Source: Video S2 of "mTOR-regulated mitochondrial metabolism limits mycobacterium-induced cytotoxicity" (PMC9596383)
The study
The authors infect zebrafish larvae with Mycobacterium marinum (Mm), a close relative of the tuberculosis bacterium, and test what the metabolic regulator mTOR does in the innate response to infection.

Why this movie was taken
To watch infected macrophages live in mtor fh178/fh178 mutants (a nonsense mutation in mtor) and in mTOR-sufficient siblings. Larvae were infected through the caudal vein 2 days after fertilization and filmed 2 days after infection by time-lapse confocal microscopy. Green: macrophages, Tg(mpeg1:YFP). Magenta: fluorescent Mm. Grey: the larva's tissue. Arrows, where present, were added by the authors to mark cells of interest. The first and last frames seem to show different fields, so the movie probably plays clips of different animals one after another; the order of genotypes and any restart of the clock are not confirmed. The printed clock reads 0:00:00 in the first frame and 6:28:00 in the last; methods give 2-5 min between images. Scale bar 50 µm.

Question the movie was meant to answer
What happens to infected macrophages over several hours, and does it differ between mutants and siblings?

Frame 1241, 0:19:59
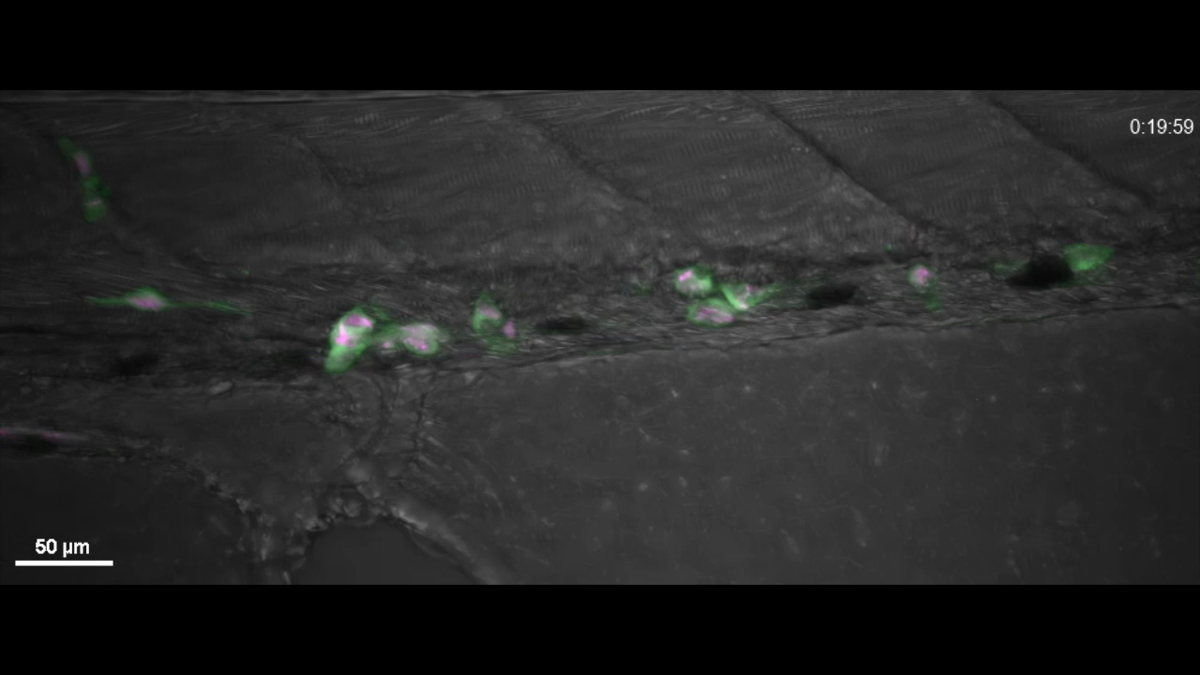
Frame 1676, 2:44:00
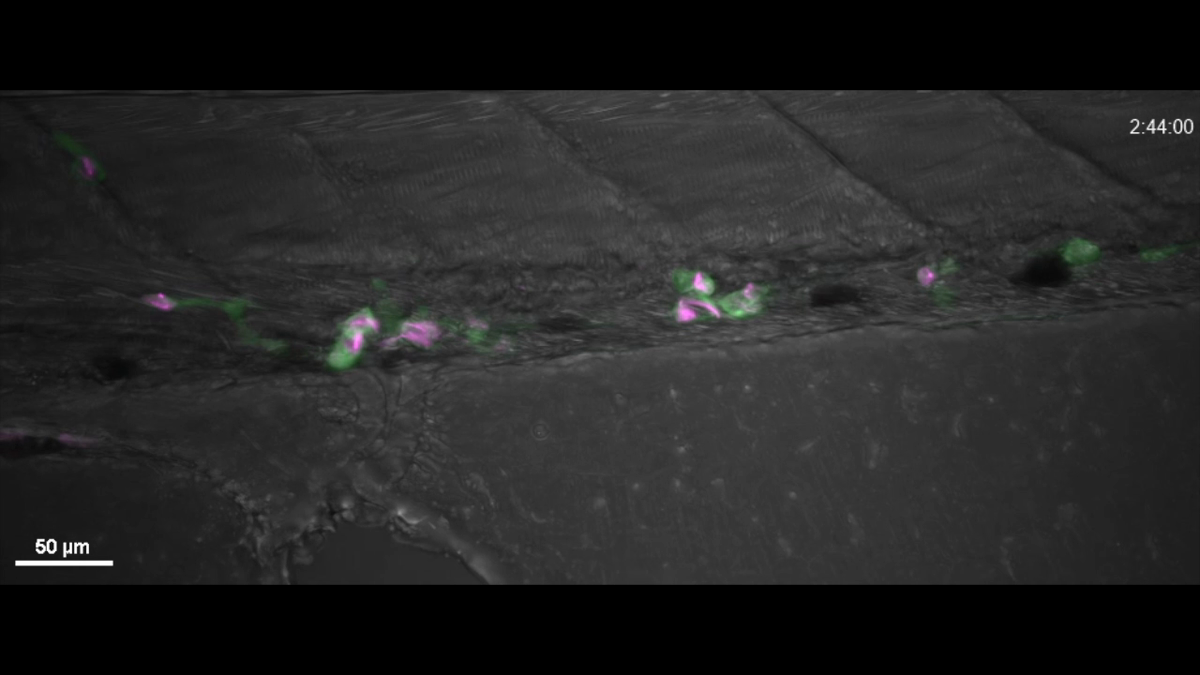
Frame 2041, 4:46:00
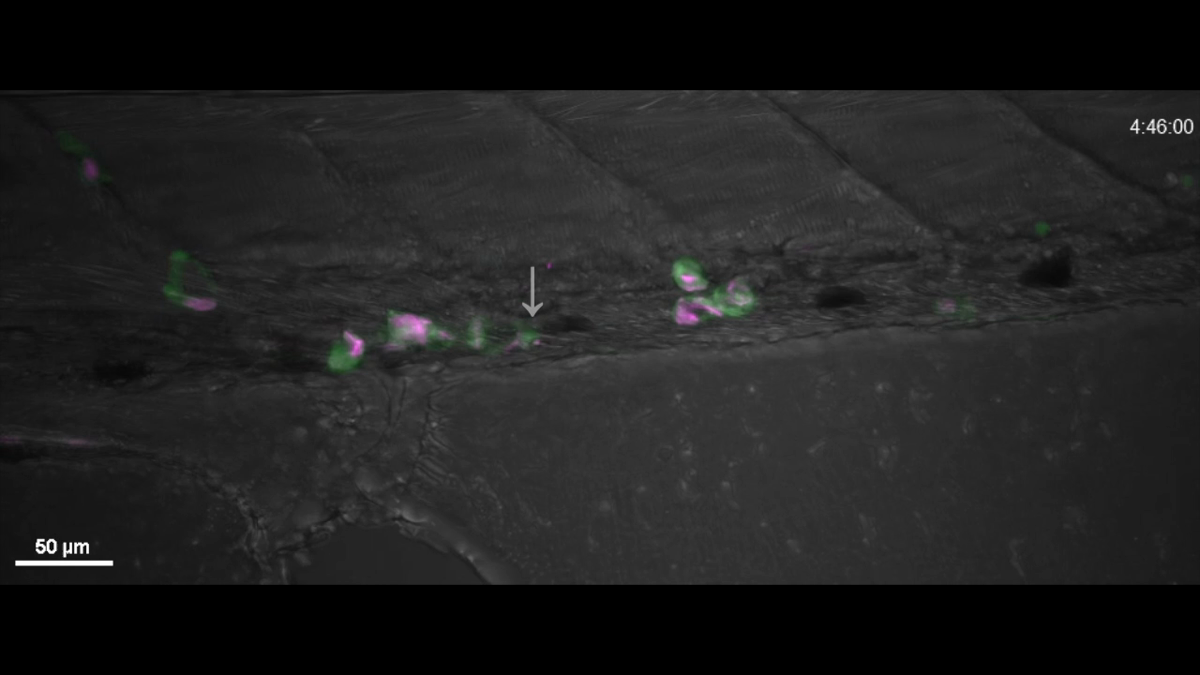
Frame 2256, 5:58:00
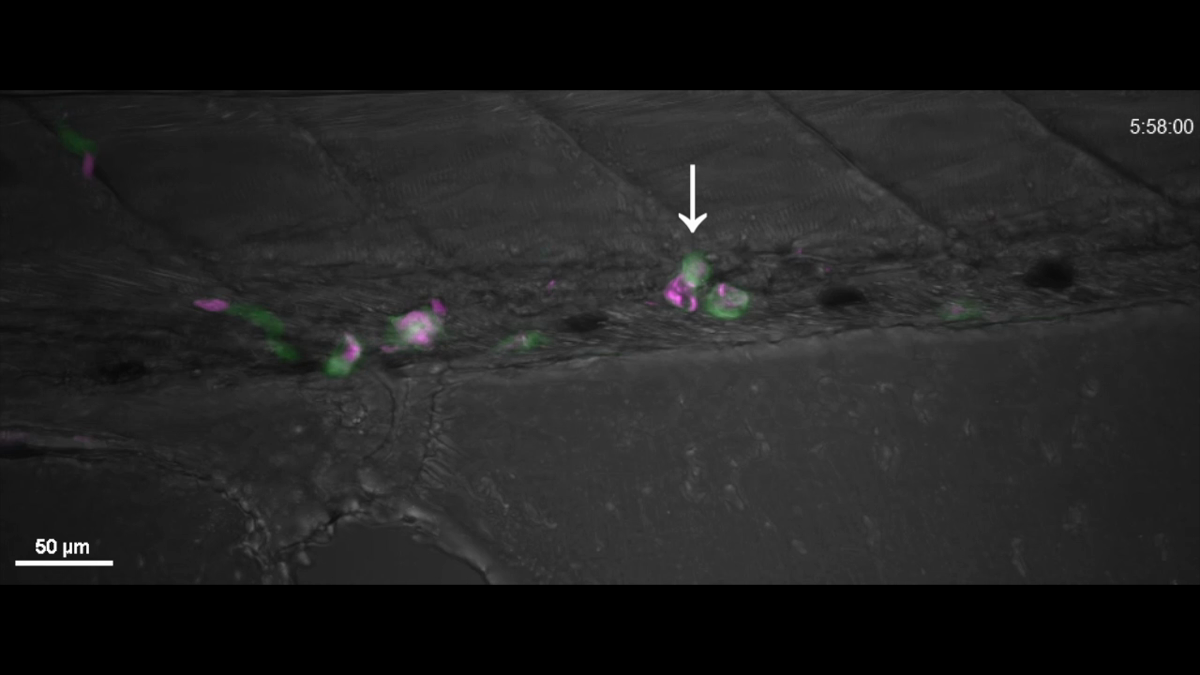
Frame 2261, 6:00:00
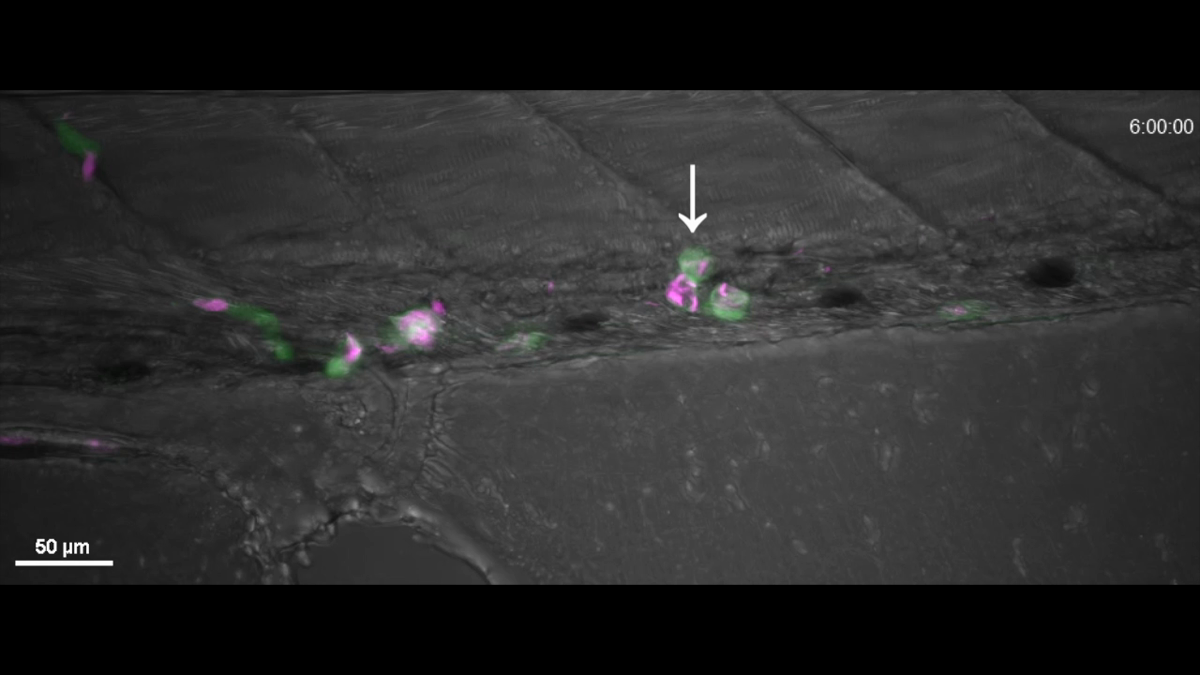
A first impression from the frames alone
Hosts whose Mm forms a compact bar lose their YFP, while hosts with diffuse Mm survive beside them. Seen: in the mutant group, the lower and upper macrophages each hold a sharp Mm bar or folded mass. The lower becomes largely bare and the upper balls up and loses its YFP at about 6:02-6:04. The touching neighbour, whose Mm is mostly mottled through the cell with at most a small bar, stays YFP-bright throughout. In the mtor+ larva the column macrophage with a bar-like clump also loses YFP, while the rounded host with paler overlapping Mm and the re-uptake host with spread Mm keep theirs. Known: corded or aggregated mycobacteria can be more damaging to macrophages than dispersed ones. Inference: the packing of the bacteria, not only their number or the host genotype, may predict which host fails. The sample is small, and the large-load re-uptake host in the mutant is a partial exception.

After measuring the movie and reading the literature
Bacterial clump shape did not predict macrophage fate
Three neighbouring infected macrophages suggested that tightly clumped bacteria mark the cell that fails, but across the ten cells that could be followed clump shape did not separate the six that lost their fluorescence from the four that kept it, a sample too small to rule out a weak effect.

What could not be tested comes first. The claim that bacterial packing predicts which macrophage fails needs three-dimensional, load-matched measurements and a death marker. This movie offers two-dimensional pictures of one larva per genotype and loss of YFP.

The local contrast is real. Among three touching mutant macrophages, the upper and lower hold sharp masses and the neighbour a mottled load. Early peak-to-mean bacterial signal is 3.9 and 3.6 against 2.8. The upper cell's YFP collapses in one sampled step (55 to 22) while the neighbour keeps its own. The lower cell fades slowly and carries no author arrow. Later the neighbour has its own bar and the three values converge (3.0, 2.6, 2.9).

I then followed every host that could be separated: ten, of which six lost YFP and four kept it. Four measures of compactness, taken before loss and independent of host outline, did not separate them: AUC 0.46, 0.42, 0.29 and 0.42, where 0.5 is chance. Restricting losses to the three clear deaths changed nothing. The single most compact load (5.99) belongs to a host at the top left that still has green beside it at the end. The far-left host ends with a sharp bar and as much YFP as the neighbour.

Some results favour the original rule. An elongated mutant host with a compact load also loses its green. The two arrowed dying cells I first used as diffuse counter-examples are weak: the pale mtor+ cell is small and filled by one rounded mass, and the mottled mutant cell's bacteria sharpen before loss. The far-left host dims as it splits. Total bacterial signal leans towards the losers (AUC 0.75, p 0.13), so load remains open. Three of the six losses might be hosts moving away. With ten cells, a weak effect cannot be excluded.

Neither other movie opened could be read host by host: one is too bright before an arrowed death, the other too crowded.

The source paper counts these deaths and reports lower burdens in dying mutant cells (Fig. 2E-G); I found no packing measure. Its cording is extracellular growth after macrophage loss (Fig. 1). Aggregate toxicity itself is known: one large M. tuberculosis aggregate killed 71% of human macrophages against 47% for several small ones of equal total, and M. abscessus clumps kill macrophages. The cause of loss here is untested, and nothing new is supported.

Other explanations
(a) Packing truly raises risk but 10 cells cannot show it: for, trio early, V, literature; against, all AUCs below 0.5; 0.12. (b) Load or Mm brightness rather than packing: for, total signal AUC 0.75; against, p 0.13, early F has the highest total (62k) and survives, U and N differ little (29k vs 22k), and 2D brightness is not volume; 0.13. (c) Some losses (L, V, C) are host departure: for, gradual fading, green processes leaving, no arrows; about 0.4 for each cell and compatible with any option above. (d) Focus or flicker: rejected for U, whose green drops in one step while touching N keeps its own; about 0.03. Remainder 0.02 other.

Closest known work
Nearest opened: PMC5319838 (eLife 2017): in human macrophages, one large Mtb aggregate killed more often (71%, n=62) than several small ones of the same total (47%, n=47). Same idea, load-matched; differs in Mtb, in vitro, WT hosts, packing at uptake. PMC5047892 (opened passages): clumped M. abscessus kills J774 macrophages, smooth does not. Abstract only: PMC8674758, PMC10642369. Searches found no per-host packing test in mtor-mutant fish. Left as new from this movie: nothing supported.

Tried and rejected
Host-mask compactness: detects visible bars but depends on host size, failed for T, was poor for V, R and C; replaced by the mask-free circle test, which changed the ranking of F, A and V. Circles can include neighbours' Mm, mainly in the trio. Total signal, fixed-circle time courses, saturation, flicker and red/blue equality were checked. My first report gave about ten cells without a count, left out V's fit to the rule, and leaned too hard on P and A; corrected here.

